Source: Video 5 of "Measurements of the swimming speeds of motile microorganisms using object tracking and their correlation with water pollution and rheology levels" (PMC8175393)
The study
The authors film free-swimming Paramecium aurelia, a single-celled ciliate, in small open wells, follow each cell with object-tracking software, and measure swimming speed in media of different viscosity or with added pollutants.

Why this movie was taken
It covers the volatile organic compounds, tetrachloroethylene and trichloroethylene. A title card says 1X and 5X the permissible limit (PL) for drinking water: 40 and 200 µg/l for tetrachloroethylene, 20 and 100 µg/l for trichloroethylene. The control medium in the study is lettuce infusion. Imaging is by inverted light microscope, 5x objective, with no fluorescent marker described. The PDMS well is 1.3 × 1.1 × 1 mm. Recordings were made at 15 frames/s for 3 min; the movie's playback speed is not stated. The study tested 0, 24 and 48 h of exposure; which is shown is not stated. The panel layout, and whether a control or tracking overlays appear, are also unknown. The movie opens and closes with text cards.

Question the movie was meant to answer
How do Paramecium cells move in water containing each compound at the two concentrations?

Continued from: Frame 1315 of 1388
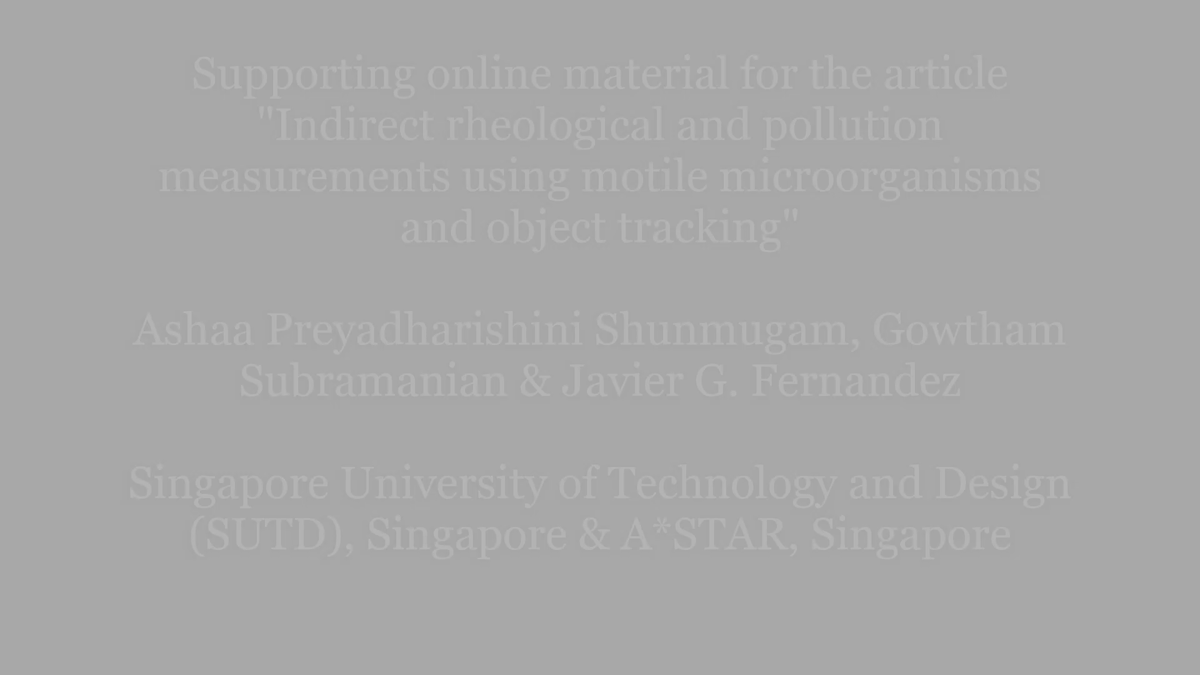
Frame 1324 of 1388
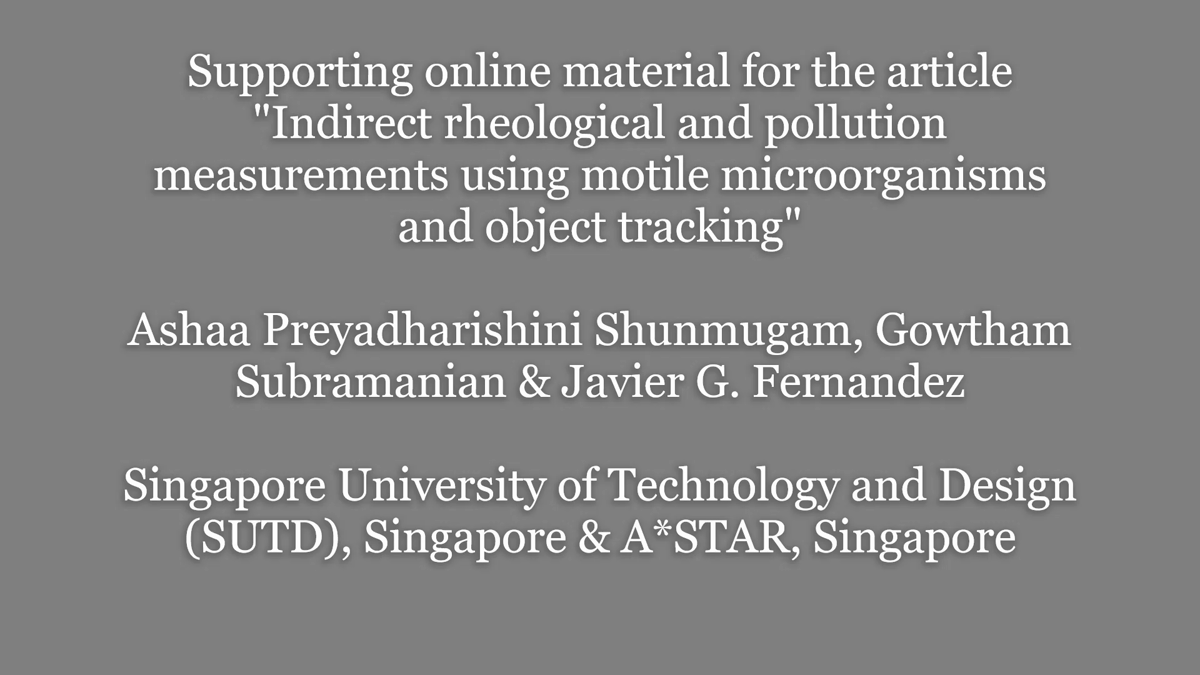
No Paramecium is in view: the closing card has only become fully legible, so this interval adds nothing on swimming, recovery or survival. The last cell's fate in 5X trichloroethylene stays unknown.

The title pairs pollution with rheology, and that separates two ways a ciliate can slow down. At Paramecium's scale viscous drag dominates, so a thicker medium loads every cilium and slows a healthy cell. The solvents cannot plausibly act that way here: 200 µg/l tetrachloroethylene is about 1.2 µM and 100 µg/l trichloroethylene about 0.8 µM, far too dilute to change water's viscosity appreciably. If the slow 5X swimming was a solvent effect, it would have to arise in the cell, in its membrane, energy supply or ciliary control. The movie cannot choose among these, or exclude browsing near the floor. Repeated tracks of many cells alongside untreated controls would be needed.

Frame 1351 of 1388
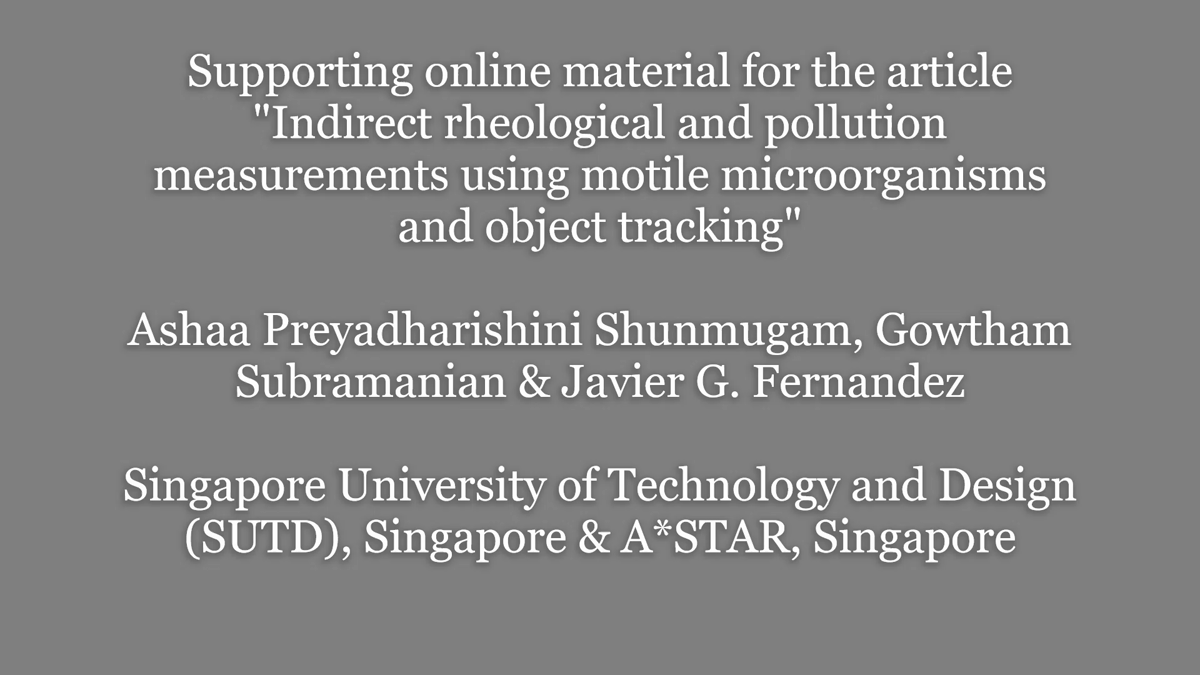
No Paramecium is in view and the closing card has not changed, so this interval says nothing about swimming, recovery or survival. The followed cells' last visible states still stand: both 1X swimmers were lost near the walls after fast travel, and both 5X swimmers were still moving slowly under their own cilia, the tetrachloroethylene cell at a partly recovered pace.

The conclusion is therefore unchanged. Slower swimming at five times the limit fits weakened ciliary drive, but also browsing on the floor, and one followed cell per condition without an untreated control cannot separate them.

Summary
Paramecium swims by beating its cilia: dynein and ATP supply the power, while membrane voltage and calcium entry set beat direction. In 1X tetrachloroethylene (by frame 259), one cell crossed open water on a gently weaving, probably helical path at about a tenth of a body length per frame, then slid along a wall at nearly the same pace and was lost from view (frame 391). In 5X tetrachloroethylene (frames 394–694), the visible cell crept at a small fraction of that pace, turned after touching a small clump, then backed up, tipped on end and pivoted (around frames 565–590). It left at up to a third of the 1X pace. In 1X trichloroethylene (frames 697–967), a cell swam as fast as the first, following three walls in turn. In 5X trichloroethylene (frames 1000–1297), the visible Paramecium crept at about a tenth of the 1X pace and curved through more than 100 degrees without touching the wall, while a much smaller oval swimmer circled briskly nearby. Tiny specks in every well crept in unlike directions, so they were probably living microbes, and no current carried the cells.

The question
The movie answers partly. It shows how single cells moved: fast runs and wall-following at 1X of both solvents (frames 112–350 and 697–967), and slow creeping with turns at 5X of both (frames 394–694 and 1000–1297). The tiny microbes moved at similar rates per frame in all four recordings, so a difference in playback rate is an unlikely cause. The contrast fits a dose-dependent weakening of ciliary drive, but does not establish it. One Paramecium was followed per condition, without an untreated control, and exposure time is unstated. The slow cells were in focus with settled debris, so may have been browsing on the floor, and the 5X tetrachloroethylene cell partly sped up. The same study's erythromycin movie shows a similar fast 1X and slow 5X pair, so the pattern is not special to these solvents. No mechanism is shown.

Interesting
1. The swimmers span about one twenty-second of the well, roughly 60 µm, about half the usual length of P. aurelia. They could be starved, recently divided or another small ciliate, or the scale could be off. I am fairly sure of the relative size, not of its cause. A stage micrometer, staining of the nuclei and sequencing would test this.

2. The two slow 5X cells turned differently: the tetrachloroethylene cell backed up and pivoted, like an avoiding reaction, whereas the trichloroethylene cell swept one smooth arc. Calcium-driven reversal therefore probably still works at 5X tetrachloroethylene. The arc may reflect uneven beating or cilia stalled against the floor; confidence is low. High-speed imaging of cilia, in treated and untreated cells near and far from the floor, would separate these; washing out the solvent would test reversibility.

3. The 1X cells turned along walls without a visible avoiding reaction, one of them after an almost head-on approach, so shallow contact cannot be the whole reason. In P. tetraurelia only about a tenth of contacts with pillars triggered the reaction (PMC10206458), so this is probably normal, but a solvent-raised threshold is not excluded. Comparing reversal rates by contact angle, with and without solvent, plus voltage recordings, would test this.

